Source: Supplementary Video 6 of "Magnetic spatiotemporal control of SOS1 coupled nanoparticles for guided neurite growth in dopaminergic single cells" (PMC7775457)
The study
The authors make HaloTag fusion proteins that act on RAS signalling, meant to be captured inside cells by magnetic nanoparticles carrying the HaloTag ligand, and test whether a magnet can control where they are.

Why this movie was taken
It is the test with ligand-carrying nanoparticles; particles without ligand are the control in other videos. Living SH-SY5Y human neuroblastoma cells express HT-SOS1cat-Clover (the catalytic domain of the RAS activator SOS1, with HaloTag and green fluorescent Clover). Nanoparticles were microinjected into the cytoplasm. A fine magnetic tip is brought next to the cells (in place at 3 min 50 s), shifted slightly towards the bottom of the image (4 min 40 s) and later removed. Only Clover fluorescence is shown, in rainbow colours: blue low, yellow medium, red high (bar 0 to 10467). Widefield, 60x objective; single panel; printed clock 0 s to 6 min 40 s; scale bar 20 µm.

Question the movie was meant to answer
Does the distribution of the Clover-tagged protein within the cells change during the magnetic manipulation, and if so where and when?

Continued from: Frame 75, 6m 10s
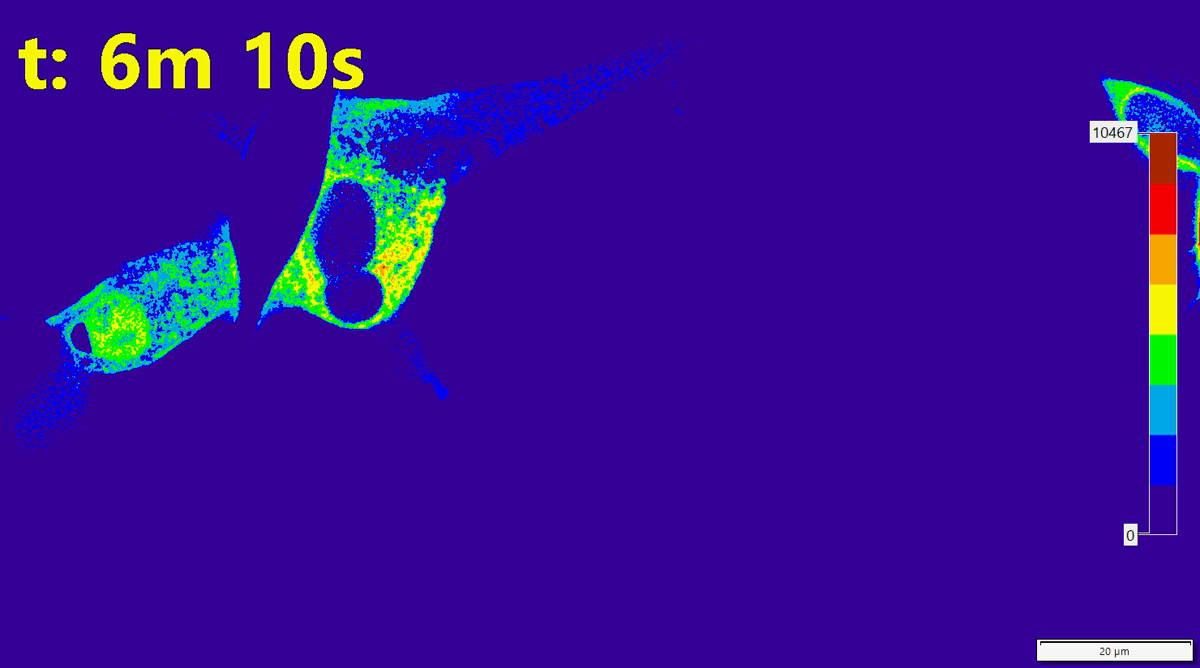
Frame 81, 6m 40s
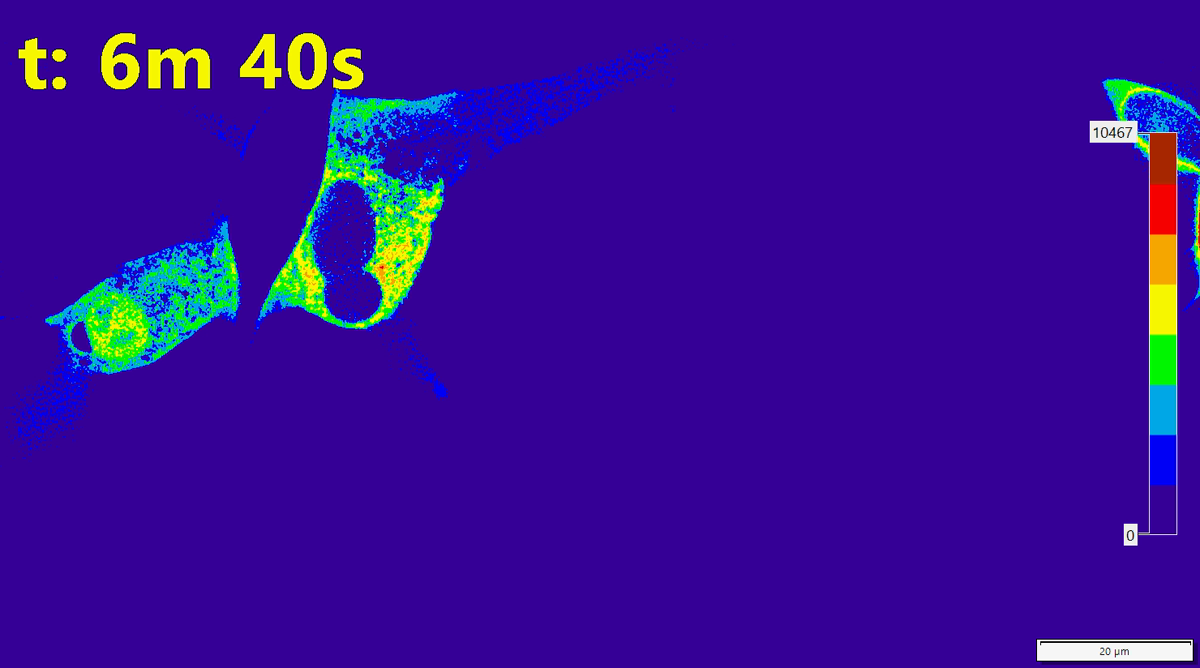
SOS1cat-Clover stays in its relaxed, broadly cytoplasmic distribution, and the flank band does not re-form. In the larger cell the strongest signal remains inside the cytoplasm, in the notch between the two compartments and beside the lower one, and changes only within the earlier flicker, so the redistribution after the magnet's withdrawal was essentially finished by 6 min 10 s. The flank region as a whole stays about a quarter brighter than the opposite side, where the two were nearly equal at 0 s. The paired particle recording shows particles still densest there, so a particle-bound pool may be slow to mix back. The magnet-facing edge becomes slightly scalloped by 6 min 40 s without gaining signal, so small edge movements do not rebuild the band.

The thin process persists and its end keeps a weak spot, about half its peak and still well above its early level. Part of the trapped pool therefore remains, with particles beside it. Most SOS1cat never visibly moved, probably because it was not bound to particles, and Clover cannot show whether RAS signalling changed.

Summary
SOS1's catalytic domain activates RAS where it meets it, and HaloTag lets ligand-bearing nanoparticles, and thus a magnet, carry it. At 0 s most SOS1cat is spread through the cytoplasm of two cells. The larger excludes it from two compartments; the smaller has it in a probable nucleus. The paired particle recording of these cells shows the tip at the far side by 51 s, well before its final position at 3 min 50 s, so later frames are not a magnet-free baseline. From about 1 min 10 s a band builds on the larger cell's upper magnet-facing flank, reaching about 1.3 times the opposite side by 2 min. It slides down the flank from 3 min 10 s, is strongest low on the flank near 4 min, moves back up from 5 min, and relaxes inward at 5 min 30–40 s when the tip is withdrawn. A spot appears at the end of a thin process by 3 min 50 s, peaks at 4 min 40–50 s, and falls to about half by the end. The process is faintly present at 0 s, so it did not newly grow. Both cells dim steadily, as in the control, so bleaching contributes. Most SOS1cat never visibly moves.

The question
Yes, for a minor pool in the larger cell. SOS1cat-Clover collects on the magnet-facing flank, follows the tip down and back up, gathers at the process end, and largely leaves the edge once the tip goes. Particles show the same shifts in the same places. The opposite side loses about 23% by 3 min 50 s against about 12% in the neighbour's cytoplasm, which fits transfer as well as bleaching. In the control with ligand-free particles, the tip-facing to opposite-side ratio of particles rises from 1.25 to over 5 while that of Clover stays near 1.2, which argues against cell thickening or particle fluorescence leaking into the Clover image. Recovery is incomplete: the flank stays about a quarter brighter than the opposite side and the spot persists weakly. The neighbour shows no matching Clover shift.

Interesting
The neighbour's particles line up on its facing edge and later leave, yet its SOS1cat does not follow. It may hold too few particles, or their ligand may be poorly accessible. The difference is clear, the cause a guess. Counting particles and free HaloTag per cell would test it. Its probable nucleus also contains SOS1cat but no particles, which argues against a lasting tear in the envelope; enclosure at division is possible. DNA and envelope dyes would help.

The spot forms at a process end while the cell body holds most SOS1cat. A narrow, closed process may trap a concentrated particle pool, which could create a local RAS signalling site. I am fairly confident of joint accumulation with particles, less so that bound protein explains all the signal rather than some swelling. A volume marker and a RAS-GTP sensor would separate these, with ligand-free particles as control.

The larger cell's upper body shifts about 1.3 µm away from the magnet side over the movie, mostly after 2 min, while its tapered base hardly moves. It continues after the tip leaves, so direct pull cannot be the cause. Lost adhesion, traction or a lingering response to injection are possible. Tracking adhesions with and without a magnet would test it.

